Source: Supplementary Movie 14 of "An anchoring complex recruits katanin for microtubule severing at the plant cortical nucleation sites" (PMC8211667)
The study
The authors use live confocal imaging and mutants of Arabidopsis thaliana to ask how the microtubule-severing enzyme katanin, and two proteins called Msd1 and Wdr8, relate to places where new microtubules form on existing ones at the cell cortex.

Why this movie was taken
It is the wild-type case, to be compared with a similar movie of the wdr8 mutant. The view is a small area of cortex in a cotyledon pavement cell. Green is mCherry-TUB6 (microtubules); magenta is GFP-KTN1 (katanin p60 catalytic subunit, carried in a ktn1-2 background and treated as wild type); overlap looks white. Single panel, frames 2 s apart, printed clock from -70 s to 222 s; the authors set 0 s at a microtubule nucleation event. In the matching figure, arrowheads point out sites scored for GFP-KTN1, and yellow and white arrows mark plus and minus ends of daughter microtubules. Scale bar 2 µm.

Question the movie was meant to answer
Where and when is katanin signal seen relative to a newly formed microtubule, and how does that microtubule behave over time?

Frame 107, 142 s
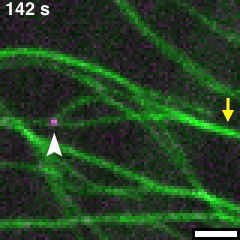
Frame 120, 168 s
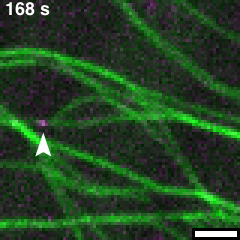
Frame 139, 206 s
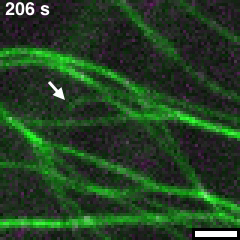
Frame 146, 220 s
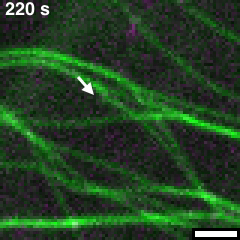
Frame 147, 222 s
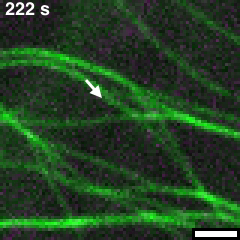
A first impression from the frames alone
KTN1 jumps about 0.5 µm along the mother at release, away from the daughter. Frames: KTN1 sits on the daughter's foot to 166 s. At 168 s it lies about 0.5 µm away along the mother, stays there at 170 s, and is gone by 172 s as the gap opens. The authors' filled arrowhead moves with it. Established: katanin is usually pictured acting at the nucleation site and then leaving, and the nucleating complex can also leave after release. Inference: if the mother's arm lost at -46 to -42 s was a plus end, the jump is toward the mother's minus end. The spot could be katanin, perhaps with the spent nucleation complex, sliding or being carried after the cut, or a new binding event. A marked move along the lattice at release is not explained by the background.

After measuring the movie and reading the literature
Cutting enzyme shifts off-site as microtubule is released
As a new plant microtubule is cut free, the spot of cutting enzyme at its base shifts about half a micrometre in one 2-second frame and then vanishes, which the authors already show for this same event and report for 60% of the 30 releases they scored.

The observation is real, in one event. The katanin spot sits at the foot of the daughter microtubule, with jitter of at most about a pixel, until 166 s. At 168 s the foot is at background and a compact spot lies about 0.53 µm to the left on the mother. It is there at 170 s and gone at 172 s, as the daughter's foot begins to pull away. Microtubules elsewhere do not move (at most 0.05 px). A recount with saturated spots restored finds 81 katanin detections elsewhere in the movie, more than I first reported, but they sit at recurring bundle and crossing sites; near the base on either side there are none except in these two frames. A chance neighbour is therefore unlikely, though 2 s sampling cannot prove that one particle moved.

It is not new. Figure 3b is this event frame by frame, with arrowheads on 168 and 170 s and the legend 'katanin particles dislodged from the branch base'. The text reports dislodging in 60% of 30 events from three cells and concludes that katanin's hold on the nucleation site is destabilised just after severing. I adopt that reading; cause and mechanism are untested here.

Several results go against the wider idea of sliding in a set direction or being carried with the complex. The only other wild-type katanin release I opened, a bundled daughter in Movie 19, shows katanin creeping about 0.16 µm the opposite way with the daughter's minus end. In Movie 11 the nucleation-complex marker MZT1 fades in place. In Movie 13 katanin leaves the Msd1a spot one frame before Msd1a itself disappears, and Msd1a does not travel with it. Each is a single event. The step is also larger than expected from the published in vitro spastin diffusion rate.

The control behaves as reported: in the wdr8 movie no base signal passes threshold in 155 frames (maximum z 3.4), while the same measure finds katanin at a nearby crossover in 53 frames.

Mother polarity is inferred: her right arm is lost leftward within a few frames, like a shrinking plus end, and the daughter branches rightward, so this jump was probably toward the minus end. That is one of two releases measured and supports no rule. What remains beyond the paper is a step size and a single direction: low interest.

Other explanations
(1) KTN1 leaves and another KTN1 binds nearby, about 13%: not excluded at 2 s. For: KTN1 spots do recur at other sites (81 detections). Against: none within 8-14 px of the base in the other 145 frames. (2) KTN1 carried off together with the spent complex, about 8%: not tested in this movie. Against: MZT1 fades in place in Movie 11 (1 event); in Movie 13 (1 event) KTN1 is gone from the site at frame 33 while Msd1a is still there, near its earlier position, and both are gone at frame 34. A KTN1 spot about 0.9 µm away in that frame could be a displaced one or one of the mobile cytoplasmic spots. (3) Directed motor transport, about 1%: one step, then standstill. (4) Drift, channel offset or annotation: about 0%. Mechanism untested: published in vitro spastin diffusion, 0.0126 µm2/s, gives rms about 0.22 µm in 2 s, so 0.53 µm would be a rare step (about 2%). This counts against simple sliding at that rate; a hop with rebinding or faster diffusion remains possible.

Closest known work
PMC8211667 (source, opened): same event, same reading, with a count; does not give step size or polarity in the passages read. PMC10095862 (review, opened by keyword): katanin recruitment and recycling of the complex after severing; no displacement found. PMC3521757 (opened by keyword): spastin diffuses on microtubules in vitro without directional bias, coefficient said to be comparable to katanin; not in cells, not at release. PMC5443160 (abstract only): no displacement mentioned. Left as new: only the measured 0.53 µm and a one-event direction.

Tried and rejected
Stage drift, channel offset, annotation capture (a check peak search failed this way and was replaced), tubulin bleed-through (slope about 0.10, subtracted), chance neighbour (recounted in a check after finding the first mask dropped saturated spots), common backward direction (Movie 19 contradicts), travel with the complex (Movies 11 and 13 give no support). The Movie 13 peak coordinates in a check are noisy and partly pulled by arrows, so the frames themselves were used.

